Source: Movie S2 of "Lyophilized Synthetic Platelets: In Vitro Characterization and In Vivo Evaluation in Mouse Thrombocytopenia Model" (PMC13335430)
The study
The authors make a freeze-dried version of a liposome nanoparticle that carries peptides binding von Willebrand factor (VWF), collagen and activated platelets, and test it in microfluidic channels, in human plasma and blood, and in mice with low platelet counts.

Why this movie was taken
It is a check of the microfluidic set-up before nanoparticles are tested. A BioFlux channel was coated with equine fibrillar type I collagen, blocked with BSA, and the collagen labelled with Alexa Fluor 350 (shown blue). Purified soluble VWF labelled with Alexa Fluor 488 (shown cyan) was then flowed through at high shear (60 dyn/cm2) for 10 min with real-time fluorescence imaging. The methods for this check list no cells, platelets or nanoparticles. Single panel, a stretch of channel. The frames have a scale bar without a printed length and no clock; the frame interval, the part of the 10 min covered and the flow direction in the image are not stated.

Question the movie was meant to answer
Does soluble VWF attach to the collagen-coated surface under flow, and if so where and when?

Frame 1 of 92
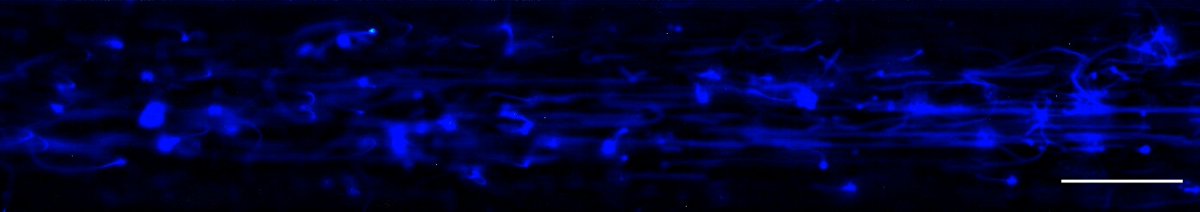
This channel is a stripped-down injured vessel wall, with fibrillar type I collagen standing in for the matrix that damage exposes and purified VWF as the only plasma protein meant to meet it. The methods list no platelets, so any binding should reflect the two proteins alone. From other work, VWF circulates as long, mostly coiled multimers that dock on fibrillar collagen mainly through their A3 domains. Once tethered, drag can stretch them and expose the A1 domains that capture platelets through GPIb. The 60 dyn/cm2 used here is high, arterial-type shear, so a multimer must bind quickly and through several sites to stay. The experiment asks whether VWF does so, and whether it favours collagen over the BSA-blocked surface.

The collagen is already laid down unevenly, as long fibres running mostly along the channel, curled strands and dense knots from which fibres radiate; the alignment probably dates from flow during coating. These knots may offer the most binding sites. VWF has not visibly accumulated: the collagen carries almost only its own label, even around the knot in the close-up. One bright point on a collagen clump could be an early VWF deposit or an aggregate, and a single frame cannot decide.

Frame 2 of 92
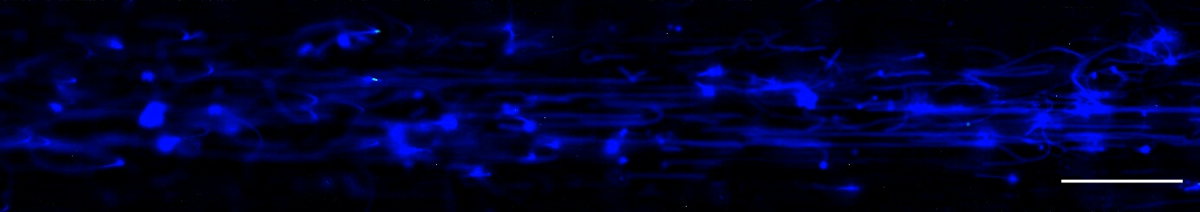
The collagen is yielding to the flow before much VWF has settled on it. The dense clumps stay anchored, but their loose strands have swung and straightened along the channel: a curled loop near mid-channel has opened, and several clumps now carry short tails along its axis. This is probably drag on fibres attached at only some points, perhaps as flow started or strengthened; a slight focus shift could add to the change in outline. So the collagen is partly flexible, and pulling strands out may expose more of their surface to passing VWF.

VWF still does not coat the network, and the clumps and long fibres carry almost only the collagen label. However, the bright point on the upper clump persists as a short streak, and a second streak has appeared at the end of a nearby tuft. Both could be early VWF deposits, drawn out by shear or riding on moving strands, but trapped aggregates remain possible. Lasting there and growing would favour VWF capture.

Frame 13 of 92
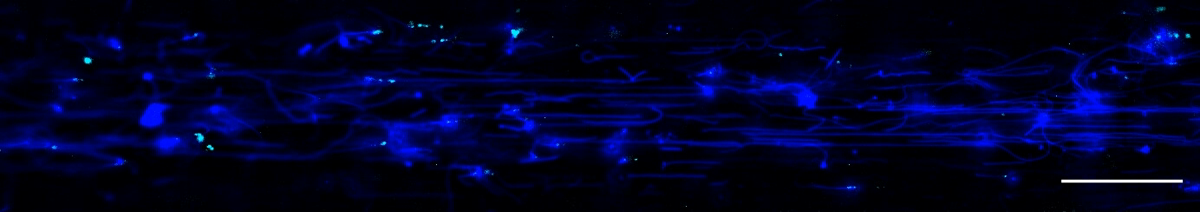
VWF is now attaching to the surface as separate deposits, with captures and losses running together. The streak near the upper clump has persisted and its neighbour has become a short row of spots, which favours capture over passing material. New deposits have lodged and stayed on the collagen knot near the upper margin by the scale bar, on an upper mid-channel tuft, and beside the large clump at the opposite end. Several landed nearly full size: the tuft gained its main deposit within one frame. A large cluster also struck the radiating collagen knot near the scale bar just after frame 2 and lost almost all its signal within three frames, so dense collagen can stop VWF without holding it.

Capture is sparse: most long fibres and dense clumps remain bare, weakening my idea that collagen density alone sets where VWF binds. Accessible tips and edges may matter more. Such large spots probably hold many multimers, either arriving as aggregates or self-associating on the surface. A row near the channel margin lies over little visible collagen, so thin fibres or nonspecific sticking remain possible.

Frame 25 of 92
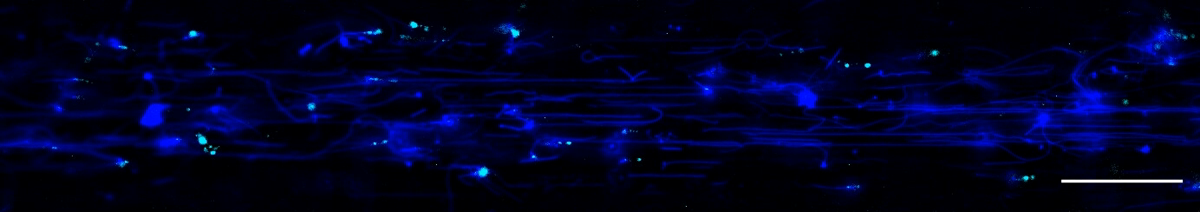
VWF keeps arriving as whole packets: large, compact deposits appear within a single frame near full size, then mostly shrink or fade. Preformed multimer clusters landing whole would explain this better than slow build-up. One lodged on a small clump near the lower margin and has stayed, while another on a curved strand has lost about half its signal without spreading.

Retention varies. Beside the knot at the scale-bar end, a large deposit crept along the channel for several frames and reached the edge of the view, so it may have travelled on rather than detached. Smaller ones edged the same way, suggesting flow toward that end, with bonds breaking and re-forming under drag. Other deposits fade in place, through shedding or possibly bleaching. The site beside the large clump lost signal and then regained a larger deposit, so some spots probably recapture VWF.

The collagen has barely shifted, so its early rearrangement seems complete. Most long fibres remain bare, and capture stays patchy.

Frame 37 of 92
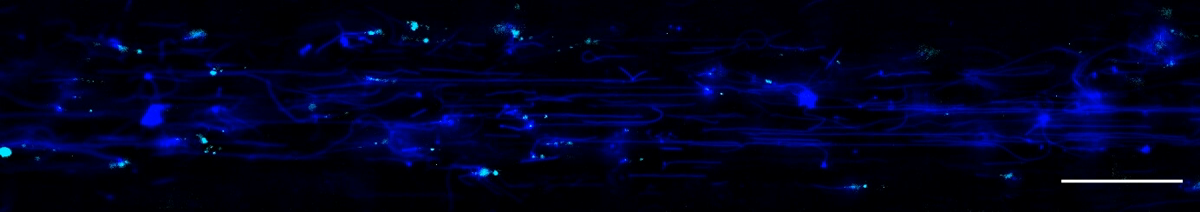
VWF capture continues as turnover at scattered sites rather than a coat spreading along the collagen. At the end opposite the scale bar, a small streak beside a thick fibre bundle lasted a few frames. Then a far larger deposit suddenly appeared there and stayed. A VWF cluster probably landed on or beside material already held, perhaps through VWF self-association. Because this site lies at the very edge of the view, a cluster sliding in from upstream or stopping there by chance is also possible.

The bundle also caught smaller deposits, so long fibres can bind VWF, if sparsely. These dimmed while creeping toward the scale-bar end over stationary collagen, and a fragment near the large deposit moved further the same way, strengthening my reading of flow direction. The lower-margin clump kept its deposit and gained a neighbour on its downstream side. Elsewhere, a deposit near the upper margin enlarged, then faded into faint specks, through shearing apart, bleaching or defocus. Several spots near the upper margin past mid-channel nearly disappeared, so losses still offset much of the gain.

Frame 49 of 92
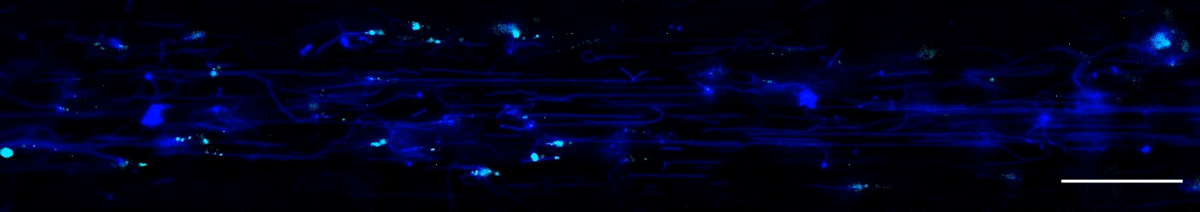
The collagen knot near the upper margin at the scale-bar end has become a strong VWF trap, building up its deposit in stages. It held only faint specks until a compact deposit landed. A broader, grainy patch then filled the knot's upstream side, brightened and dimmed slightly, while the surrounding collagen stayed still. Growth on the side facing the presumed flow suggests fresh arrivals rather than the first cluster smearing downstream. The knot probably combines dense A3-binding sites with exposure to flow, and VWF self-association could help. The hazy outline may partly reflect collagen standing out of focus.

Elsewhere, clusters still land abruptly: two large deposits joined the row of spots just upstream of mid-channel, and another that lodged further upstream, at the edge of a collagen tuft, grew and stayed. Meanwhile, lower-margin deposits toward the scale-bar end thinned to haze. The large deposit at the upstream end barely moved, so some attachments withstand this shear. Most long fibres remain bare, so capture concentrates at a few retentive sites.

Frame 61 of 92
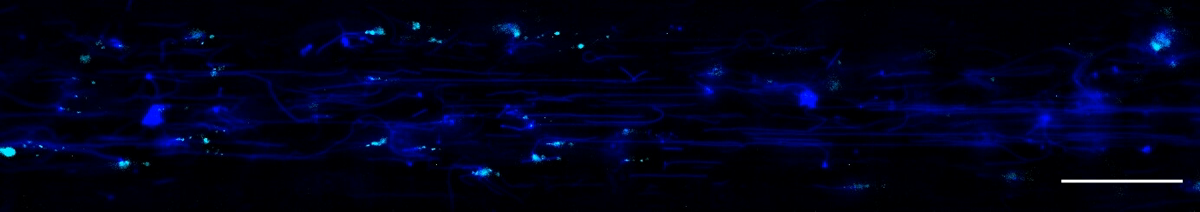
VWF keeps recharging sites that already hold it, while deposits elsewhere often fail to last. The knot at the scale-bar end lost about a third of its signal, unevenly, until a compact cluster landed on its upstream edge at the end of the interval. That step supports fresh capture of a whole cluster from the flow, although the knot's collagen and its bound VWF could each have stopped it. Part of the preceding loss may be focus, because neighbouring faint deposits dipped at the same moment as the knot.

Two clusters that landed upstream of this knot, one near the curled fibre, dimmed to haze within a few frames, as did one just downstream of the large mid-channel clump. By contrast, the upstream-end deposit stayed bright. Such uneven loss argues against uniform bleaching alone and favours differences in bond number, though saturation could hide some dimming.

A tuft near the lower margin toward the upstream end gained a lasting deposit, and small spots persisted beside mid-channel collagen. VWF also reached further downstream along the upper row, while most long fibres remain bare.

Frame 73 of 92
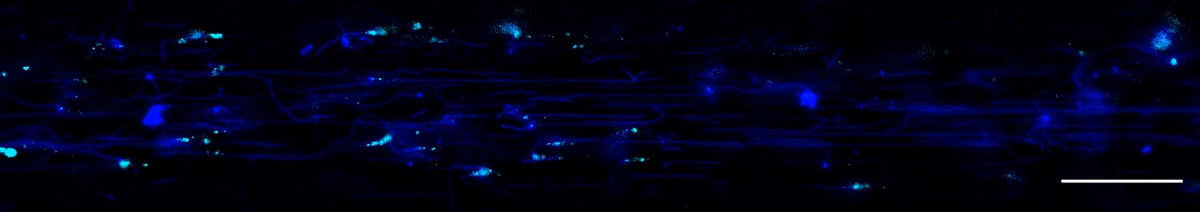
VWF is still cycling through capture and loss, and several sites that had faded to haze have now recharged. A compact cluster landed on the residue at the lower margin, between the mid-channel clump and the scale bar, and stayed while losing about a third of its signal. Another lodged on the downstream edge of the grainy deposit on an upper tuft near the upstream end and began to creep downstream. Haze can therefore mark a site that still captures, perhaps through leftover VWF, persistent collagen sites or both. At a collagen-tuft edge upstream of mid-channel, a deposit nearly doubled in one step and kept almost all of the gain, so retention differs greatly between sites.

At the scale-bar knot, the newly landed cluster soon lost its compact form and became a grainy patch, yet the knot's total signal dipped and returned to its landing level. VWF may have spread under drag or been replenished there, rather than simply lost; slow defocus at this end could add grain. A separate cluster then appeared just downstream, by fresh capture or re-tethering of a shed fragment.

Near the upstream end, new spots arrived and one crept downstream. Meanwhile, the radiating collagen knot near the scale bar held no lasting VWF, showing again that dense collagen alone does not guarantee capture.

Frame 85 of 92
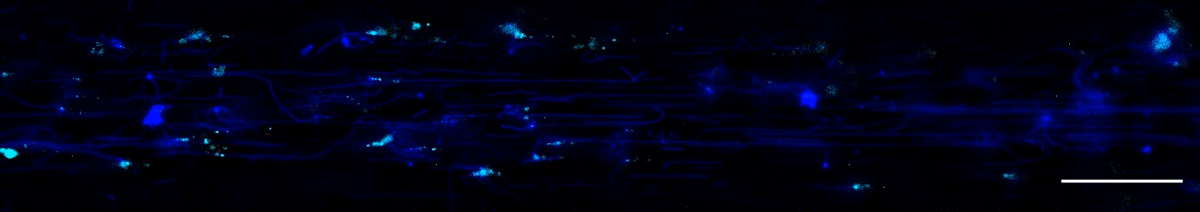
VWF deposits are still turning over with no coat forming, and new clusters lose their compact form quickly. In the upper row just past mid-channel, a cluster that had landed early in the interval lost half its signal in four frames, then a second landed on its remains in one step and also faded to a grainy patch. The repeat supports recapture. Drag may have loosened these clusters, but the patches stayed in place and widened little, so shedding, bleaching or defocus could explain much of the change. A grainy patch also brightened abruptly on the upper mid-channel tuft and lost more than half its signal by the end.

The cluster just downstream of the scale-bar knot dimmed, the one on the upper upstream tuft slid a little downstream as it shrank, and spots at the lower mid-channel nearly vanished.

Gains continued at sites already holding VWF: the scale-bar knot doubled in signal late and then partly faded, and the lower-margin haze near the scale bar regained a compact deposit, again favouring recapture. Just downstream of the large mid-channel clump, where an earlier cluster had dimmed, a patch was grainy from its first frame, so grain alone does not show that a compact cluster broke up.

The upstream-end deposit stayed bright. Collagen around the curled fibre carried only flickering specks, so lasting capture remains confined to a few sites.

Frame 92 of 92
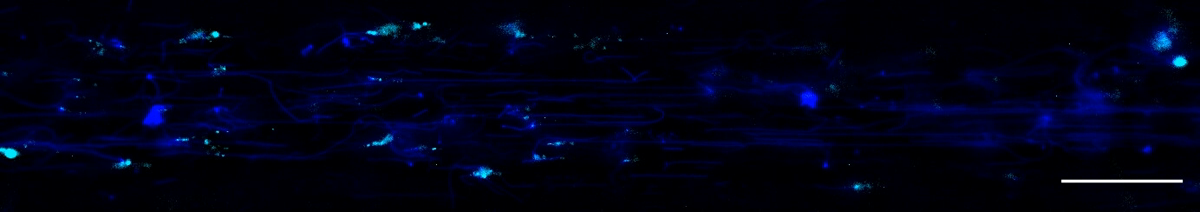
VWF is still arriving as whole clusters, and the largest new ones landed where some was already held. Just downstream of the scale-bar knot, a faint VWF remnant on dim collagen was covered in a single step by a compact deposit, which stayed to the end and narrowed slightly. The remnant, its collagen or both could have stopped it. A grainy deposit in the upper row before mid-channel grew several-fold in one frame and kept most of the gain, and the lower-margin mid-channel clump nearly doubled its signal before losing much of the addition. A smaller cluster lodged and persisted on the downstream edge of the upper upstream tuft.

Weak captures still failed: a cluster near the curled fibre quickly faded to haze, another further upstream was fleeting, and the lower-margin deposit near the scale bar faded again.

Overall, soluble VWF attaches under this shear from early on, but patchily, leaving most long fibres visibly bare. Deposits land on or beside bright collagen about twice as often as on randomly chosen nearby spots, which fits A3-mediated docking. Without a collagen-free surface for comparison, however, this movie cannot exclude nonspecific or aggregate trapping, nor show whether A1 is exposed.

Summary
Fibrillar collagen stands in for exposed vessel-wall matrix, and VWF must dock on it against high, arterial-type shear, with no platelets listed. From other work, the main collagen site of VWF lies in A3 (PMC9024624), and tethered VWF first elongates in flow, then switches A1 to its platelet-binding state under tension (PMC5567343). Frames give the only timing, since no interval is stated.

At frame 1 the collagen carried almost only its own label. By frame 2 loose strands had straightened along the channel. From frame 3 onward compact clusters landed abruptly, often nearly full size, and many then faded, or crept toward the scale-bar end, the probable downstream direction (71 tracked deposits moved that way, 6 the other). Total VWF signal climbed steeply to about frame 34, dipped by roughly a quarter by frame 43, then rose to its highest levels in frames 82–92. The upstream-end deposit appeared at frame 32 and slowly enlarged to frame 92. The scale-bar knot filled over frames 43–46 and gained signal in steps at frames 61 and 82, and a large cluster lodged just downstream of it at frame 90. VWF therefore accumulated patchily, through capture, loss and probable recapture, without forming a visible coat.

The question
The movie answers this partly. VWF does attach under flow: frame 1 shows almost none, deposits that last many frames are present by frame 8, and attachment continues to the end. It concentrates on or beside certain clumps, tufts and a knot, while most long fibres look bare. About 56% of landings fell within a few pixels of bright collagen, against 24% for nearby random positions. For landings on spots without earlier VWF the figures were 47% and 31%, so the preference is real but modest.

The movie does not establish collagen specificity. Some deposits overlie little visible collagen, no collagen-free surface is shown, and clusters may be aggregates. The collagen label also loses more than half its brightness, so late deposits over apparently bare surface are weak evidence. Frames cannot be converted to minutes, and thin VWF layers could escape detection.

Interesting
1. VWF often returns to sites that already hold it, as at the scale-bar knot (frames 43–92). Landings on existing VWF were 43% overall against about 10% at nearby random positions, rising from a quarter early to nearly three quarters late. Bound VWF may recruit more through self-association, which is described for immobilized VWF (PMC3488313), or the collagen there may be especially sticky. The pattern is clear, the cause uncertain. Two VWF colours added in sequence, with A3-blocking antibody during the second, would help separate these.

2. The stretch between mid-channel and the scale bar, with its dense fibre bundles, holds only about a tenth to a fifth of the VWF signal of the equally long stretch just upstream (frames 49–92). Fibre exposure, local shear or upstream depletion could explain this. I am fairly sure of the pattern. Reversing flow and mapping collagen height and VWF in three dimensions would test it.

3. Compact clusters often become grainy haze, as in the upper row (frames 79–85) and on the scale-bar knot (frames 61–73), where total signal did not fall overall. Drag may spread or fragment them. However, some patches were grainy from the moment they landed (frames 57, 82) and collagen at the scale-bar end slowly lost sharpness, so defocus and fading remain strong alternatives. A1 exposure is speculative: in single-molecule work tethered VWF elongates above about 15 dyn/cm2, but A1 switching needs tension above about 21 pN (PMC5567343). Refocused stacks, an A1-activation-sensitive nanobody, filtered VWF and a shear series would test this, with static bleaching controls.

